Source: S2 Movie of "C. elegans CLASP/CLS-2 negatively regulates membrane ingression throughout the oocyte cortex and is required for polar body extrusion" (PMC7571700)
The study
The authors use live imaging of C. elegans oocytes to ask how the meiotic spindle relates to polar body extrusion, the very unequal division that discards chromosomes. They compare control oocytes with oocytes lacking one of three spindle assembly proteins: CLS-2 (a CLASP family microtubule-associated protein), KLP-18 or MEI-1.

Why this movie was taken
It is part of the basic description of CLS-2, in control oocytes without depletion. An oocyte is filmed in utero, inside a whole mounted adult worm, so surrounding tissue is also in view. CLS-2::GFP (green) reports where CLS-2 is; mCherry::H2B (magenta) marks chromosomes. Spinning disk confocal, maximum projection of a z-stack with 1 µm spacing. The top panel is the two-colour merge; the unlabelled grey bottom panel appears to be the GFP channel alone. The methods give one stack every 10 s, so 170 frames would be about 28 min; playback is 10 frames per second. No clock or scale bar is visible in the frames supplied.

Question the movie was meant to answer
Where is CLS-2::GFP in the oocyte during meiosis I, and does its distribution change over time?

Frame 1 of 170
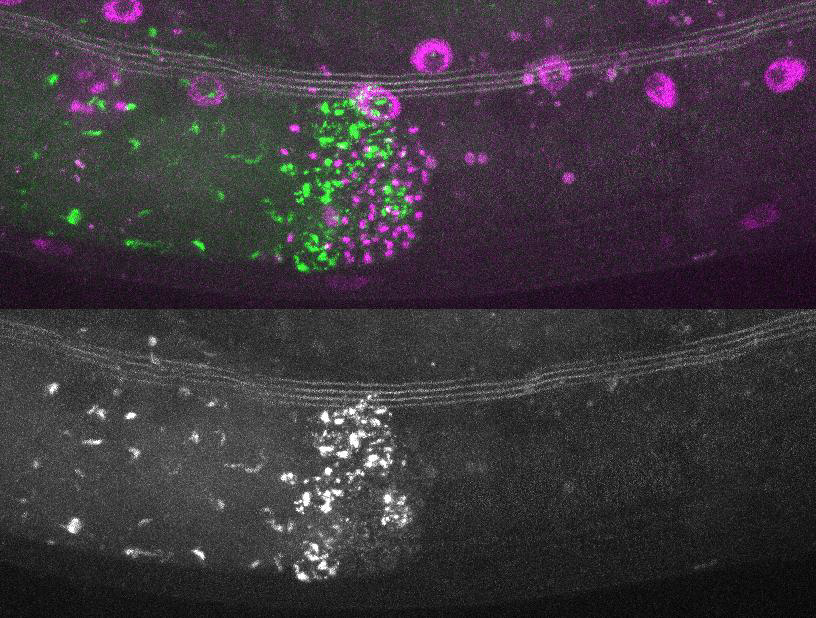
This is a *C. elegans* adult's reproductive tract, where a mature oocyte normally leaves prophase arrest, is ovulated into the sperm-filled spermatheca, is fertilized and moves into the uterus. It assembles an acentrosomal meiotic spindle, which moves to the cortex so that half of each homologous pair can be discarded in a tiny polar body. CLS-2, a CLASP, stabilizes microtubules in other contexts. The movie asks whether CLS-2 resides only with chromosomes and spindle or also elsewhere in the oocyte, and when.

The oocyte probably sits beside the spermatheca, late in prophase or near nuclear envelope breakdown. Its faintly GFP-positive cytoplasm abuts a dense crowd of compact H2B dots, most likely condensed sperm nuclei. Away from them, a loose group of H2B bodies in a diffuse haze looks like oocyte bivalents with some nucleoplasmic histone remaining; no organized spindle is recognizable.

Scattered CLS-2::GFP patches and short streaks, many away from these chromosomes, could be cortical, but projection collapses depth. The brighter clumps among the sperm are of uncertain origin: possibly oocyte-derived material, aggregates or autofluorescence. Large ring-shaped nuclei are somatic, and the parallel ridges are probably cuticular alae, outside the oocyte.

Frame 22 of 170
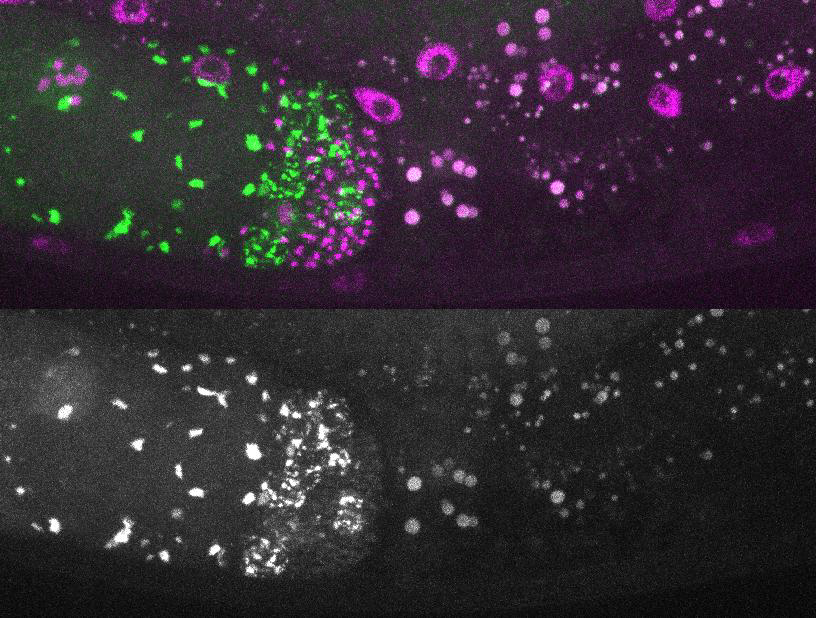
The oocyte's nuclear envelope becomes permeable, and meiosis I begins. Over roughly the first two minutes the diffuse histone around the bivalents drains away, from about 30% above the cytoplasm to near it, while CLS-2 in that region changes from weaker than the cytoplasm to equal to it. In other *C. elegans* oocytes, leakage of histone marks envelope breakdown, and tubulin then concentrates in the former nuclear volume [PMC11042349]. CLS-2 behaves similarly: its haze keeps rising to about 1.5 times the cytoplasmic level as the bivalents draw together, so it accumulates there rather than just mixing in. No spindle is resolved.

Elsewhere CLS-2 consolidates. Thin streaks become thicker, brighter clumps, nearly doubling in mean area, and near the sperm one loop-like assembly collapses into a compact body. Two patches among the bivalents also meet and form one large clump beside them. Existing pools probably condense or merge as more CLS-2 joins them, although a focal change may exaggerate the brightening.

At the end, oocyte chromosomes, CLS-2 clumps and sperm shift together while neighbouring somatic nuclei stay nearly still, probably pulled by sheath or spermathecal contractions before ovulation. The clumps among the sperm move with them, placing them in or against the spermatheca.

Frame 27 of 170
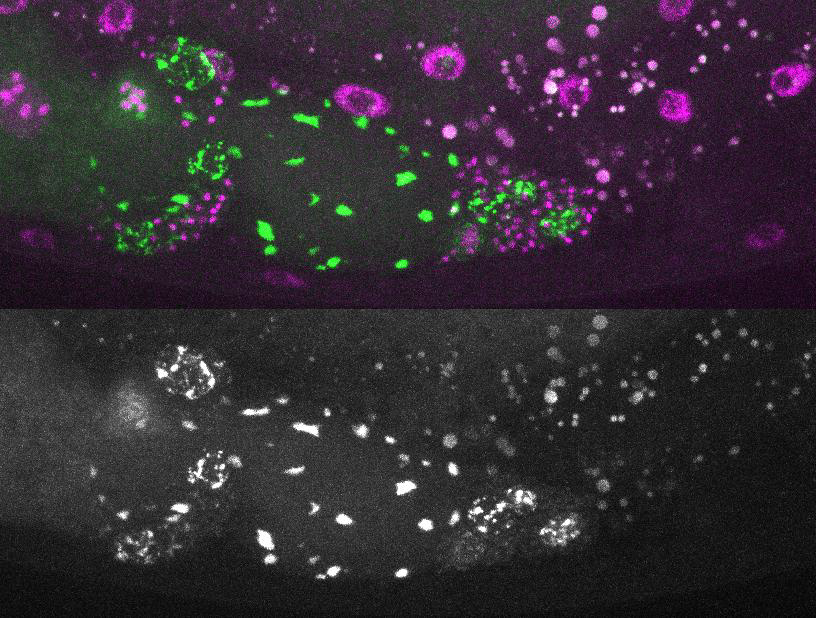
The oocyte is being ovulated: after a few frames of gradual advance, its leading part abruptly bulges past a ring of sperm and CLS-2-positive clumps, probably the distal entrance of the spermatheca. Sheath contraction most likely drives the oocyte through this narrow opening while the spermatheca is drawn over it. The oocyte splits the sperm crowd, carrying one group ahead and leaving another at the neck, while its chromosomes still trail behind.

Bright CLS-2 patches ride inside with the leading part and line much of its edge, strengthening the case that they are cortical and persist as the cell deforms. The clumps among the sperm stay in separate rounded clusters, so oocyte origin now seems less likely; residual bodies or somatic cells are possible.

The bivalents pack tightly within a concentrated CLS-2 haze, consistent with spindle assembly beginning. Behind them appears what is probably the next oocyte's nucleus, its bivalents in diffuse histone without an obvious CLS-2 haze.

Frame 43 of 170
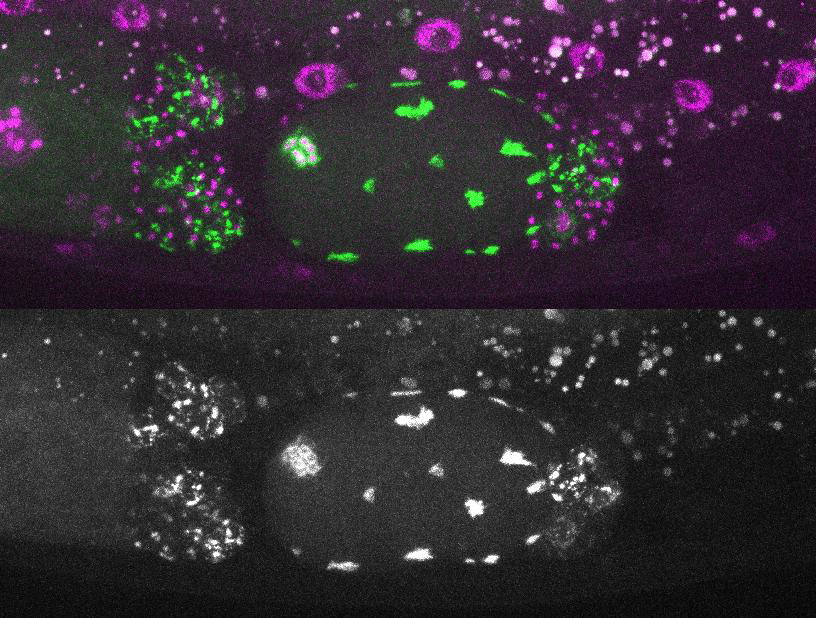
The oocyte completes ovulation, and meiosis I spindle assembly proceeds inside it. Its trailing part clears the neck within about three frames (roughly 30 s). The cell then rounds into a smooth ellipsoid with sperm gathered at both ends, fitting retention in the spermatheca with the distal neck closing behind it. Fertilization itself cannot be seen.

CLS-2 then concentrates on the chromosomes. The surrounding haze fades over the next minute or so while a sharp, bright assembly develops. Its GFP signal now outlines darker, H2B-filled bodies, suggesting that CLS-2 coats the bivalents, as kinetochore proteins do in other *C. elegans* work. Spindle poles are not resolved.

Other patches still coarsen: two neighbours approach and fuse near one edge. Patches seen edge-on lie flat along the oocyte's outline, strengthening a cortical location. They are probably related to the kinetochore-protein linear elements described in these oocytes. The trailing oocyte still lacks comparable CLS-2 patches or enrichment at its chromosomes, suggesting that these assemblies depend on meiotic progression.

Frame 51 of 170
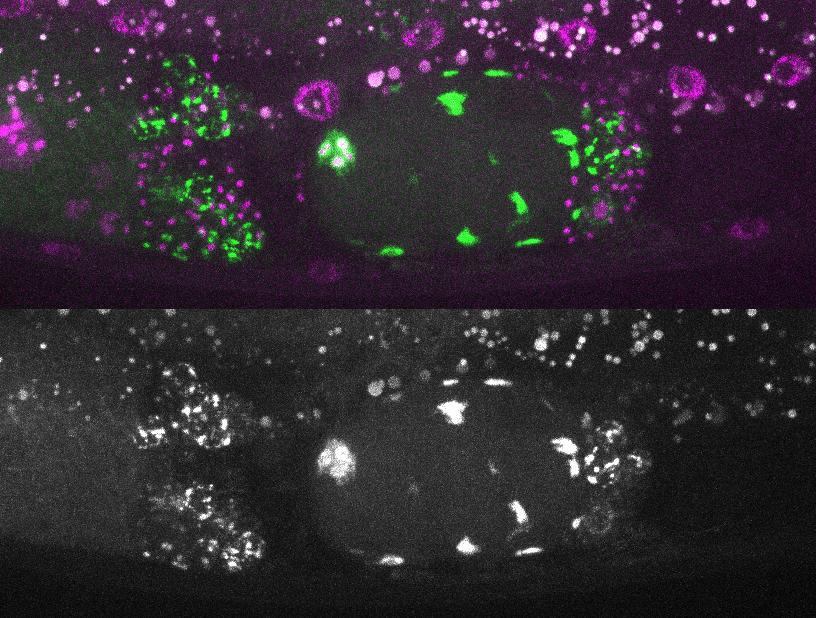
The fertilized-stage oocyte is still meiotic and held in the spermatheca. Over about 80 s it slides slowly away from the distal neck. Its chromosomes, CLS-2 patches and the leading sperm shift together while nearby somatic nuclei barely move, probably reflecting spermathecal contraction or stretching rather than streaming within the cell. Sperm still cap its leading end, so it has not visibly exited.

CLS-2 remains concentrated at the chromosomes, where its signal looks brighter and less like separate shells around each bivalent. The bivalents may be drawing together as the spindle assembles, but a changed viewing angle could also overlap them, and no poles are resolved.

Cortical patches continue to coarsen: neighbours on opposite edges meet end to end and become single flat bars, strengthening the idea that they are mobile within the cortex and merge on contact. Two small central patches dim abruptly while larger ones persist, then faintly reappear. As the gut granules in view change too, this is probably focal drift, not disassembly.

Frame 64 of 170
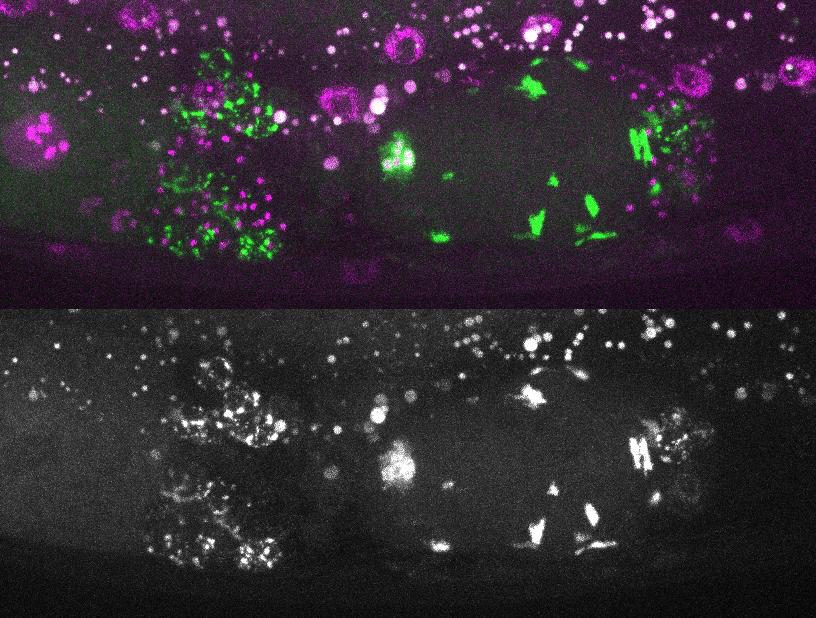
The oocyte is still held among sperm in the spermatheca, and the tissue around it is probably beginning to squeeze it toward the uterus. Over roughly 130 s the cell slides farther from the distal neck, a little faster toward the end. The leading sperm move with it, while the sperm at the neck shift less. Sperm still cap its front, so exit is not visible.

Cortical CLS-2 patches persist but now change shape more than they coarsen. At the leading edge, two patches join into a curved band, which finally appears as two linked parallel bars. Others become ragged, grow tails or bend along the outline. Local folding of the cortex could do this, although motion during stack acquisition could also duplicate or smear a patch, so I would not call these splits.

CLS-2 remains concentrated around the bivalents as an irregular, slightly elongated mass. This fits continued spindle assembly, but neither poles nor chromosome separation is visible. The trailing oocyte's nucleus, now better in view, still holds bivalents in diffuse histone without CLS-2 enrichment, consistent with its earlier meiotic stage.

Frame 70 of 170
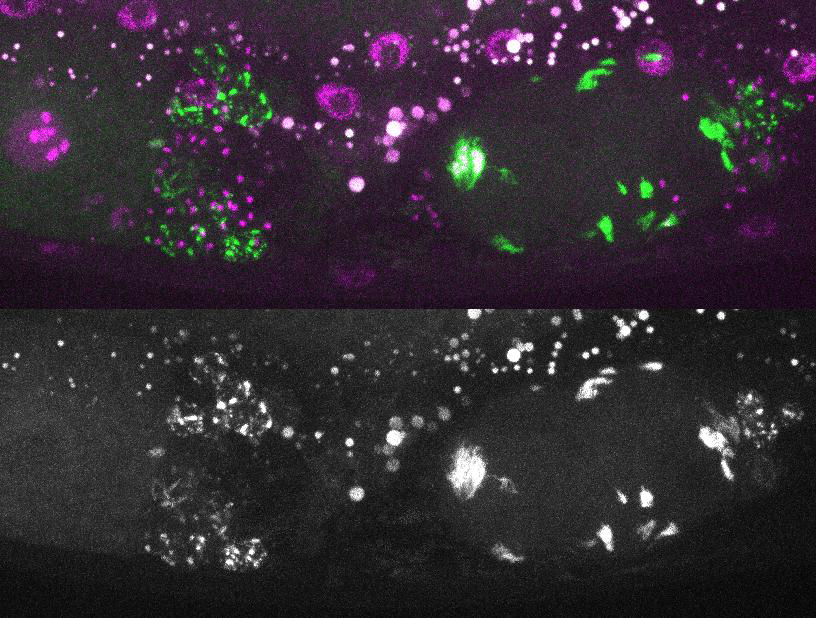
The oocyte is now advancing faster through the spermatheca, probably driven by contraction behind it. Over about 60 s, and mostly in the last 20 s, its chromosomes, cortical patches and leading sperm move toward the uterus while nearby somatic nuclei drift slightly the other way. The gap from the neck sperm widens, and gut granules come into view along its rear, as if the spermatheca narrows there. Sperm still cap the front, so exit is not established.

CLS-2 around the bivalents becomes brighter, more elongated and streaked, extending past H2B bodies that now look like parallel bars. This is the clearest sign yet of spindle organization, with CLS-2 perhaps on microtubules as well as chromosomes. The long axis lies roughly along the adjacent rear cortex, but poles are unresolved and no segregation is visible.

The paired bars at the leading edge cross, then collapse into a clump, probably as the cortex folds under pressure. Beside the spindle, a small patch becomes a thin, bent thread.

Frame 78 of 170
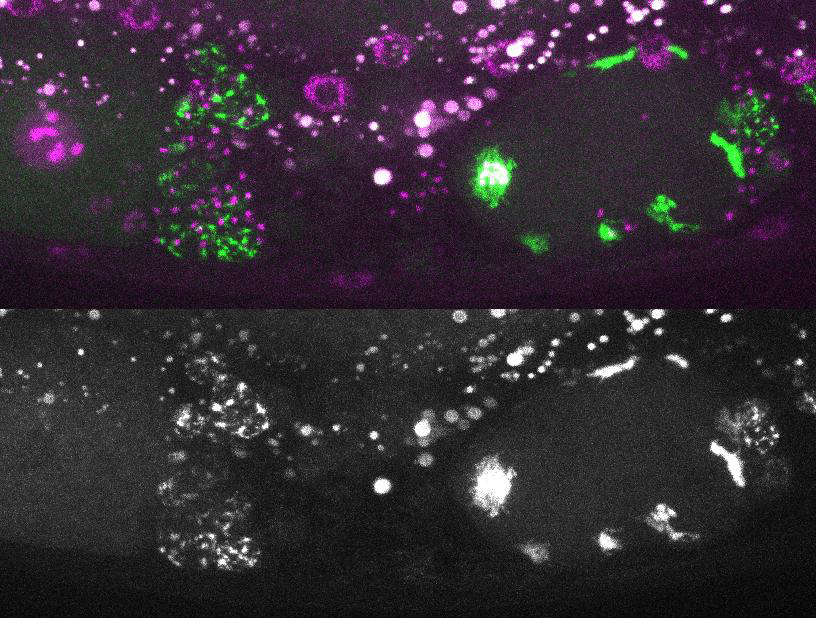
The bivalents draw back into one cluster, so the parallel bars seen earlier were not separating chromosomes, and spindle assembly apparently continues before anaphase. CLS-2 still extends beyond the H2B bodies as a dense, streaky fringe, as expected if it binds spindle microtubules as well as chromosomes. The spindle may also have rotated; its poles remain unresolved. The thin thread beside it contracts to a compact patch, which closes in and touches the spindle by the end. This may be capture by spindle microtubules, though overlap in depth is possible.

Coarsening of cortical patches resumes: several near one side line up as parallel bars, then join into a tailed clump. The leading clump reopens into a single, briefly forked bar, and ragged patches on the opposite side flatten along the outline, supporting temporary cortical folding rather than breakdown.

The oocyte's front nearly stops while its rear continues forward, and the gap behind it, back to the neck sperm, widens more slowly than before. The rear may be clearing the narrowed spermatheca, or the front may meet resistance; no valve is visible, so exit into the uterus cannot be timed.

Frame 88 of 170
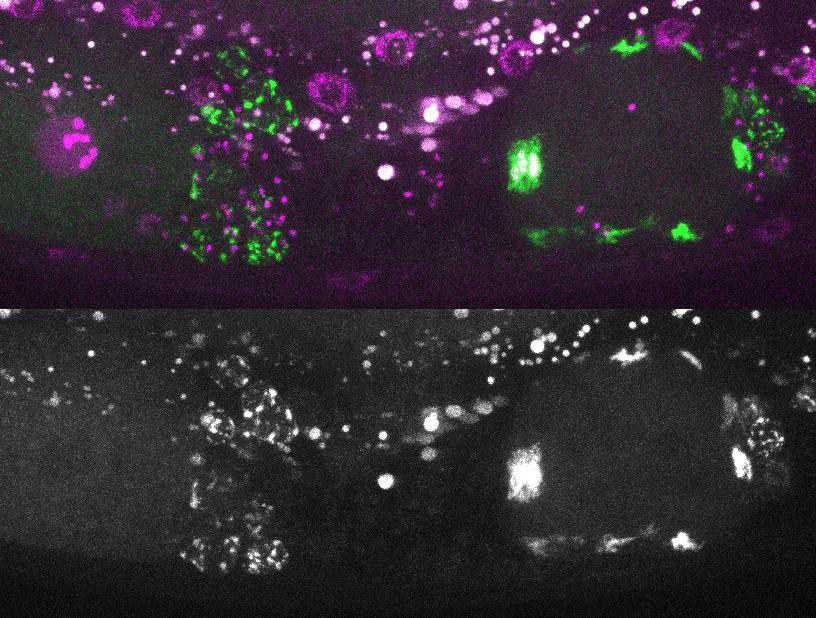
The meiosis I spindle becomes more ordered, still apparently before anaphase. The bivalents line up as closely spaced parallel bars, and CLS-2 squares off into a streaky, barrel-like block extending past both ends of them. This fits bivalents lying along microtubule bundles that carry CLS-2, but the bars show no clear separation into two sets. The thin CLS-2 thread reappears beside the spindle, so its earlier contact was not a lasting capture; it then leans in and is no longer separate, either absorbed or hidden.

Cortical CLS-2 no longer simply coarsens. Patches along one side spread into dim, ragged streaks, and the leading bar breaks up briefly and shortens, while one patch stays compact. Early dispersal is possible, but stretching of the cortex could do the same.

The oocyte becomes shorter and blunter at the rear. Its rear swings back and forth in step with the neck sperm and the trailing oocyte, while its front moves little, so late jumps mostly reflect movement of the whole tissue behind it rather than passage past the neck. A lone H2B dot within its outline could be sperm chromatin or an overlying sperm.

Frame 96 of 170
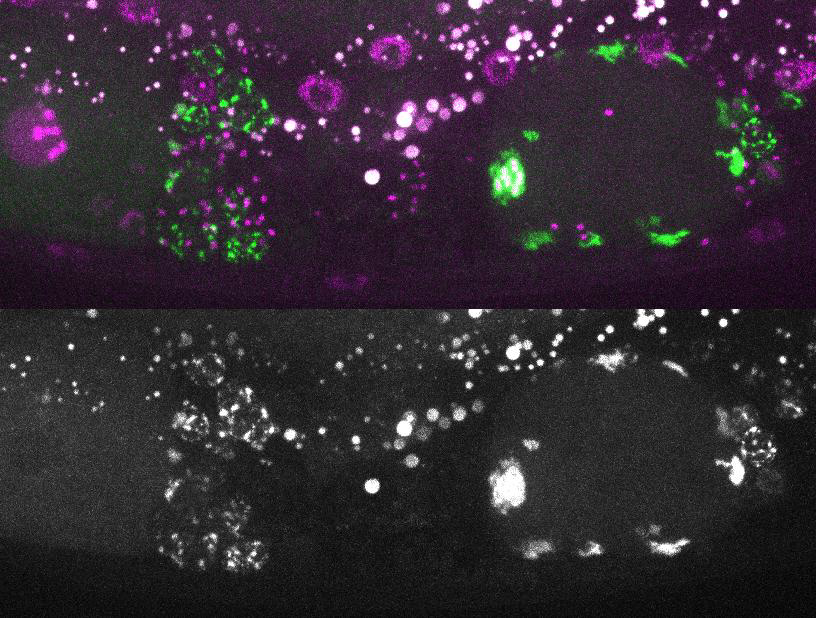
The meiosis I spindle holds a metaphase-like arrangement: through about 80 s the bivalents stay as roughly three parallel rows embedded in CLS-2, with no gap opening between two chromosome sets. CLS-2 outlines these rows and fringes their ends, but the squared block becomes more tapered and slightly tilted. Its long axis still lies roughly along the rear cortex. In other *C. elegans* work, the spindle lies parallel to the cortex before shortening and rotating for anaphase; neither is established here.

The thread beside the spindle re-emerges from its edge, then shrinks into a separate compact patch, so it was hidden or in brief contact, not absorbed.

Along the oocyte's side, ragged CLS-2 streaks draw back into clumps and bars, although the rearmost remains diffuse. This weakens early dispersal and favours reversible cortical remodelling or deformation. The oocyte, neck and trailing oocyte keep swaying together, and the distance from the neck sperm to the oocyte's rear hardly changes, so the oocyte is no longer advancing; sperm still cap the front.

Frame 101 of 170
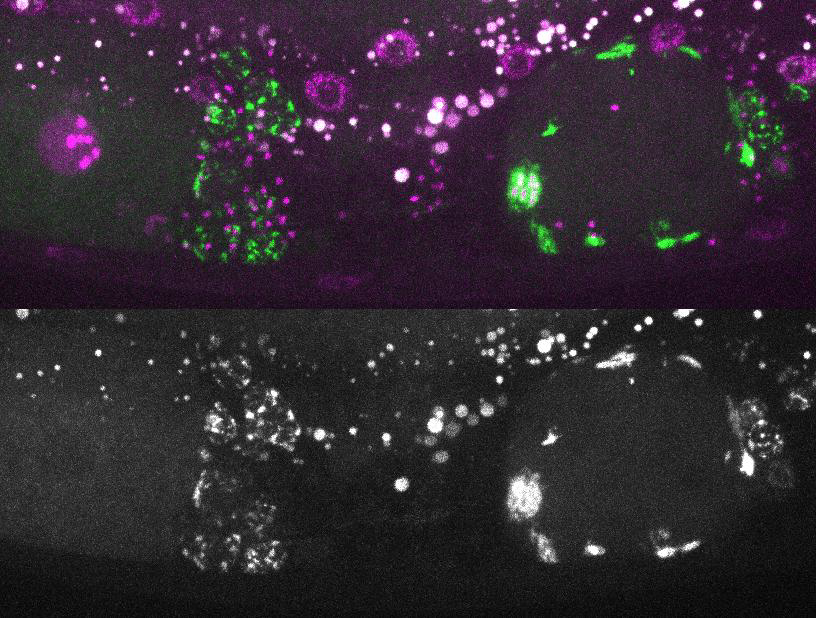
The meiosis I spindle holds its metaphase-like organization but slides along the rear cortex, mainly in the last 20 s. It moves away from the small CLS-2 patch beside it, whose position relative to the lone H2B dot barely changes, so the whole cell is not simply drifting. CLS-2 still surrounds about three closely packed bivalent rows and fringes their ends; no gap opens between chromosome sets, and neither shortening nor a lasting rotation is evident.

The ragged cortical patch ahead of the sliding spindle changes from lying flat along the oocyte's side to an oblique streak reaching almost to the spindle. The neck and trailing oocyte still lurch back and forth along the reproductive tract, carrying the oocyte's rear and front by similar, smaller amounts. The spindle slides across that direction, so swaying alone does not explain it. Cortical flow or microtubules linking spindle and patch are possible but unseen. Other cortical patches flatten or change shape without general loss. The widening gap from the small patch again argues against lasting spindle capture.

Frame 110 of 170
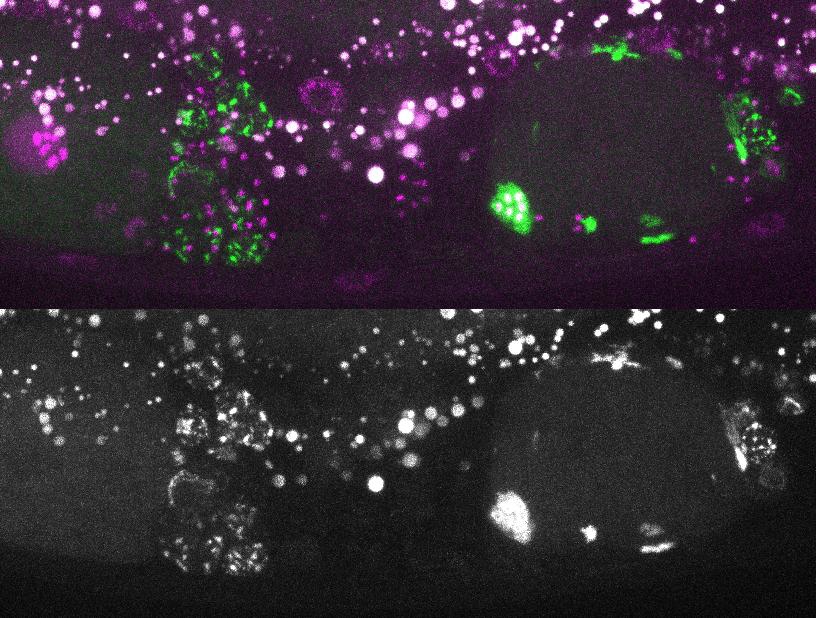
The meiosis I spindle appears to take in the ragged CLS-2 patch ahead of it. The two join within about 20 s; their connection thins into a tail, then shortens until no separate patch remains. The tail's tip stays near the oocyte's side while the spindle advances toward it, so the spindle seems to meet the patch rather than simply being deformed along with it. Microtubule capture or cortical flow could do this, though overlap in depth is not excluded.

The bivalents now appear as about six rounded H2B bodies, matching the six expected in *C. elegans*, embedded in a compact CLS-2 mass with less end fringe. Spindle rotation toward an end-on view, or shortening before anaphase, could explain this; no two separating chromosome sets are visible.

The small patch on the spindle's other side and the lone H2B dot vanish together as new granules appear over the trailing oocyte. This suggests a focal shift, not CLS-2 disassembly. Other cortical patches branch or flatten, but persist.

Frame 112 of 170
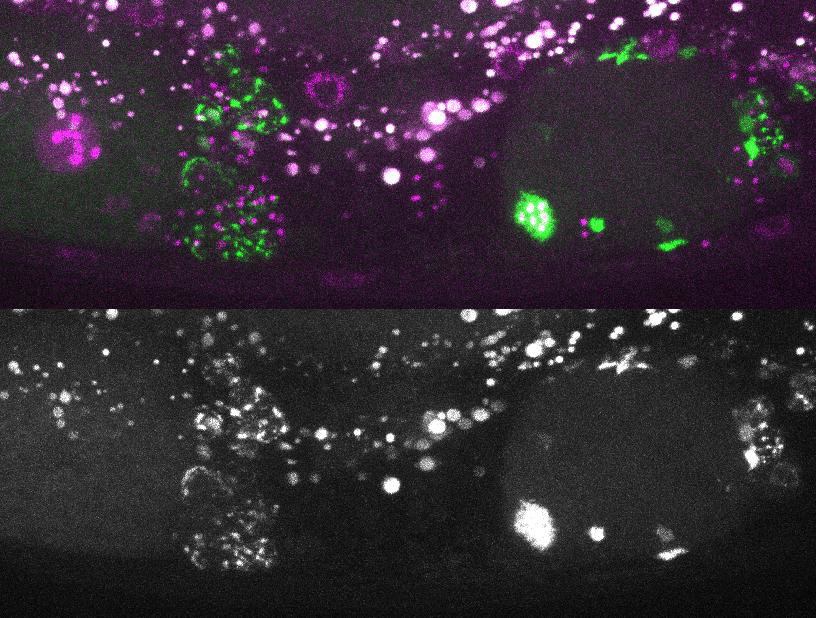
The meiosis I spindle stays compact and apparently before anaphase. About six rounded bivalents remain distinct within the CLS-2 mass, in a rosette-like cluster with no gap between two chromosome sets. That arrangement modestly favours a spindle seen nearly end-on, since in other *C. elegans* work metaphase bivalents form such a rosette when viewed from a pole, but no pole is resolved. The absorbed CLS-2 patch does not re-emerge.

Over these 20 s the oocyte's rear and spindle shift forward with the neck sperm, while the front moves less. The distance between neck sperm and spindle hardly changes, so this looks like another swing of the surrounding tissue rather than progress along the tract. The spindle closes on the small CLS-2 patch and the pair of H2B dots beside it, most likely because the cortex deforms. That patch rounds up, and the leading bar shortens into a clump, but neither disperses.

The trailing oocyte's nucleus moves furthest, toward the neck. Its bivalents spread out in diffuse histone, still without CLS-2 enrichment.

